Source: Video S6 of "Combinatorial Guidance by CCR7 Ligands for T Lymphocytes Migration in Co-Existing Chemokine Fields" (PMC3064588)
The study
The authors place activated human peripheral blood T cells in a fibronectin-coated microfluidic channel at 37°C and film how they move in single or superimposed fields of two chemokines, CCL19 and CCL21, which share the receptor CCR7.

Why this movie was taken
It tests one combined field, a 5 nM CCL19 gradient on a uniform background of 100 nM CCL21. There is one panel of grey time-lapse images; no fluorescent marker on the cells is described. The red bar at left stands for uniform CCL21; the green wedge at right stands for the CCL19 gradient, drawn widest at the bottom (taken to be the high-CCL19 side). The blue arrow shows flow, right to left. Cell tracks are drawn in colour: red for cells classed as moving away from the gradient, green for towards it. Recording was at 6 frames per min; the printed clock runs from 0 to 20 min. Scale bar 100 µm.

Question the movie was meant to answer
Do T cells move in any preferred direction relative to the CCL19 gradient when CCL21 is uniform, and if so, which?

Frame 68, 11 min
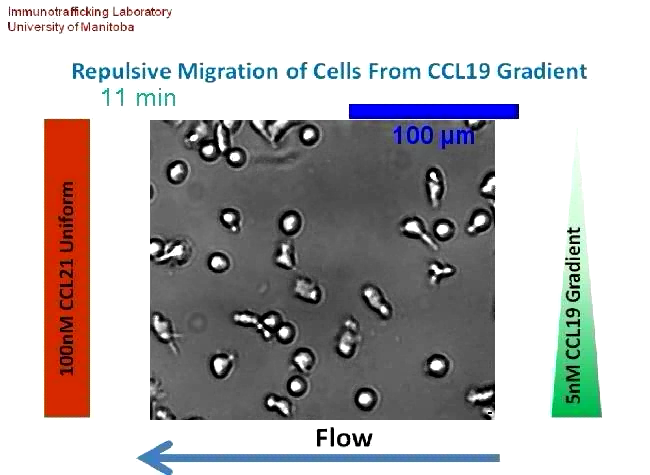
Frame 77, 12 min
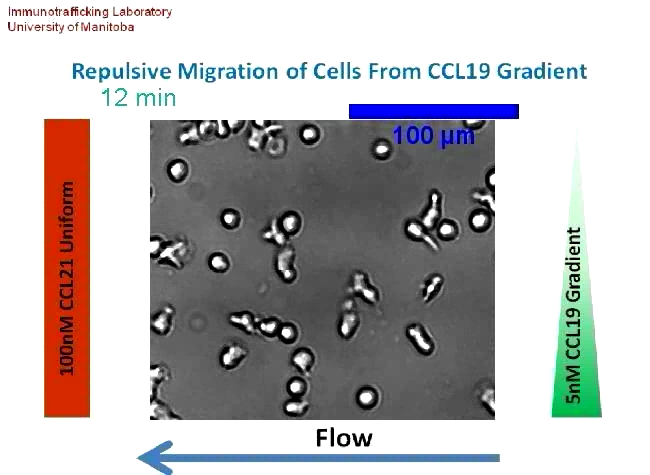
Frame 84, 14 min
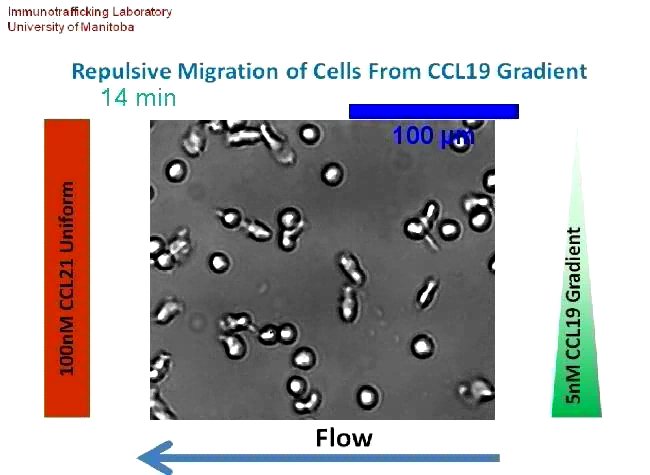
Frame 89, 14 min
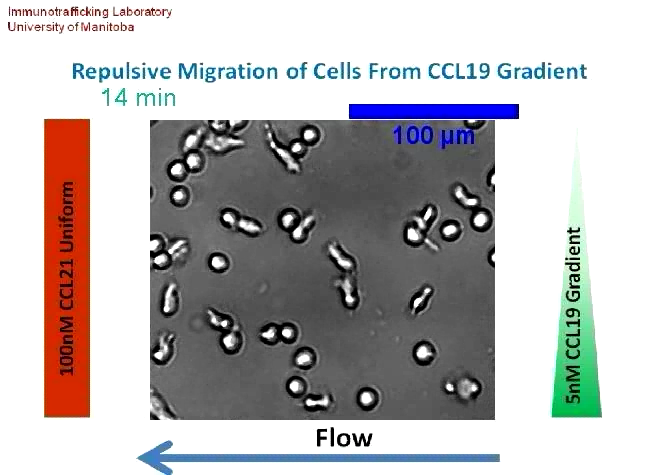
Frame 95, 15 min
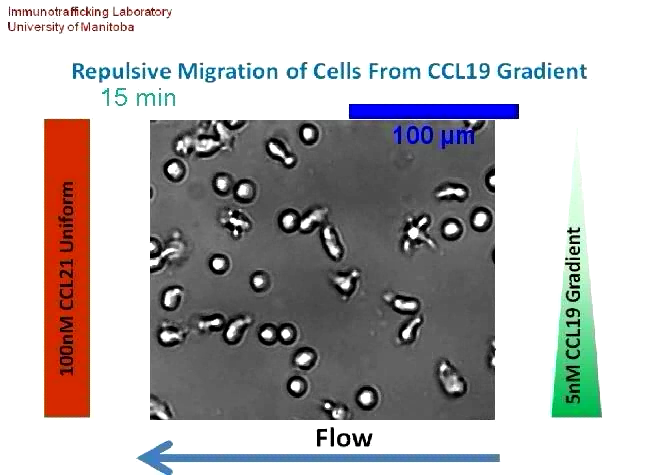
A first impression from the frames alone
Stationary round T cells act as stops where crawlers collect. Seen: the leading central crawler reaches the central round cell at about 12 min. It squeezes past, meets the next round cell at about 14 min, and stays in contact with it, ending on its downstream side, until 20 min. A second crawler docks on the central round cell and a third jams against it. By 18-20 min another crawler sits on the lower round cell and the upper-left spindle reaches the one above. The long away-from-CCL19 runs in the centre therefore end at fixed cells. Inference: round cells may hold crawlers by adhesion, attract them with a local signal, or take up chemokine and distort the field. This could add apparent direction at 10-14 min and explain why drift fades after 15 min. Chance collisions on a crowded surface are the simpler alternative.

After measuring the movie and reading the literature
Crawling T cells bump stopped ones by chance
Crawling T cells in this movie do touch round, motionless T cells for a few minutes, but across five movies they met round cells no more often than chance predicts (75 meetings against about 81), and at least two of the round cells later started crawling themselves.

The first reader saw crawling T cells ending their runs at round, fixed cells. Some of that is in the pixels. The lead central crawler reaches the central round cell at about frame 70, slips past by about frame 83 and touches the next round cell by about frame 86; a second crawler contacts the central cell for about three minutes.

The ending is misread. The lead crawler has separated from its partner by frame 113, the second walks away, and the third bumps into the second rather than into the round cell. Nor are all round cells fixed posts. The third crawler itself becomes round at frames 106-110. The round cell said to hold a crawler near the end is instead that cell extending a front and crawling off; a second round cell does the same at frame 108. That is two restarts and one rounding watched by eye; their cause is untested.

Do crawlers meet or stay with round cells more than chance predicts? The low-density, bead and simulated-walker tests could not be run, and S6 alone, with eight encounters and two exits, cannot decide. Pooling five movies (S6, S5, S2, S3, S7), mobile tracks entered the neighbourhood of round cells 75 times, against 81 (70-96) for points displaced nearby. Headings beforehand were no better aimed: 32 against 29 degrees, P=0.63. Departure rate was 0.036 per frame against 0.045 (0.027-0.064), while an implanted three-minute hold more than halved it in each movie. A general hold of that size is therefore unlikely; a weaker one is not excluded.

Several measurements lean the other way. Departure is nominally slower; objects near round cells are slower in S5, S2 and S7, though that zone is contaminated; a raw area count shows excess near round cells; a first encounter count was 73 against 48, with S6 at its upper limit, before the null was corrected; and round cells touch one another more than random in S5 and S3. Two crawlers that looked stalled in open space were in fact still moving, so contact-linked rounding stays open.

Collection does not readily explain the fading drift: tracks away from round cells lose upward movement too (-2.6 to 0.0 um per min from frames 49-72 to 73-96).

The best reading is ordinary: collisions on a crowded surface, by cells some of which alternate between stopping and crawling. The text I read and Figure 5 do not treat contacts; the authors tracked only cells that migrated. Spontaneous T-cell pausing is reported in an abstract I did not open further (PMC5747518).

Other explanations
Weak or occasional adhesion that modestly prolongs contact. For: contacts of 2-4 min; leaving rate nominally lower (0.036 vs 0.045); slower objects within 22 px in S5 (1.3 vs about 4 um/min), S2 and S7. Against: rate inside the null range; the followed contacts with crawlers 1 and 2 break within minutes; no slowing in S6 (5.3 vs 5.5 um/min, only 5 tracks). The near zone is contaminated by round-cell processes and clipped outlines. About 15%.

Contact makes a crawler round up. For: crawler 3 rounds while touching crawler 2 (1 of 1 roundings watched). Against: nothing decisive; no contact-free rounding was checked by eye, and two crawlers picked as stalled without a round neighbour proved still to be moving at about 4 um/min, so they are not counterexamples. About 5%, overlapping the reading above.

Local attraction. For: heading bins listed above; an early count of 73 vs 48, whose null dropped tracks crossing the disc centre. Against: corrected 75 vs 81; no heading difference on entry; S6 turns in the nearest bins are away from round cells (-20 to -28 deg). About 3%.

Chemokine uptake distorting the field. No chemokine image, no steering seen, channel perfused. About 2%, untested.

Round cells explaining the fading drift. Against: in S6, steps 30 px or more from round cells have mean y velocity -2.1, -2.6, 0.0, -0.8 um/min in successive 24-frame windows from frame 25 (7-13 tracks each), so the fading is present away from round cells. Small samples.

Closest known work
The only paper opened was the source, PMC3064588: same movie, no contact analysis found. The rest were seen as search abstracts, not opened, so they are leads.
PMC5747518 (not opened): human T cells in confined spaces pause spontaneously, with Ca2+ signals, even without extrinsic cell contacts. Same: intermittent stopping. Differs: confined channels, Orai1, no CCR7 ligand fields.
PMC6143661 (not opened): activated T cells aggregate in tumours through LFA-1/ICAM-1; makes adhesion plausible.
PMC7669268 (not opened): cytotoxic T cells recruit each other by CCL3/CCL4 after meeting target; here no target and no steering.
PMC5161303 (not opened): collisions on micropatterns end in reversal, sticking or walking past; not T cells.
Left as new: nothing established; only the absence of a pooled excess of encounters in these movies.

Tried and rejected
Area density of crawler mask around round cells: showed an excess close to round cells in all five movies, but not used, since the inner shell includes the round cell's halo and the null is depleted by requiring an empty disc.
Encounter null with core-crossing tracks discarded: gave 73 vs 48; corrected in a check to 75 vs 81. The corrected null is not perfect either, as outlines are clipped at real cells, which can lose encounters.
Speed and turning by distance: contaminated near contact, 5-11 tracks per near bin in S6, mixed signs across movies.
Crawlers stalling away from round cells as counterexamples: withdrawn. The two followed moved at 3.7-5.7 um/min and 3.9-4.4 um/min, close to the S6 median 5.6; the first fell to 1.4 only in its last minute.
The automated follower for crawler 2 jumped to crawler 3, so crawler 2's departure rests on the images in a check.

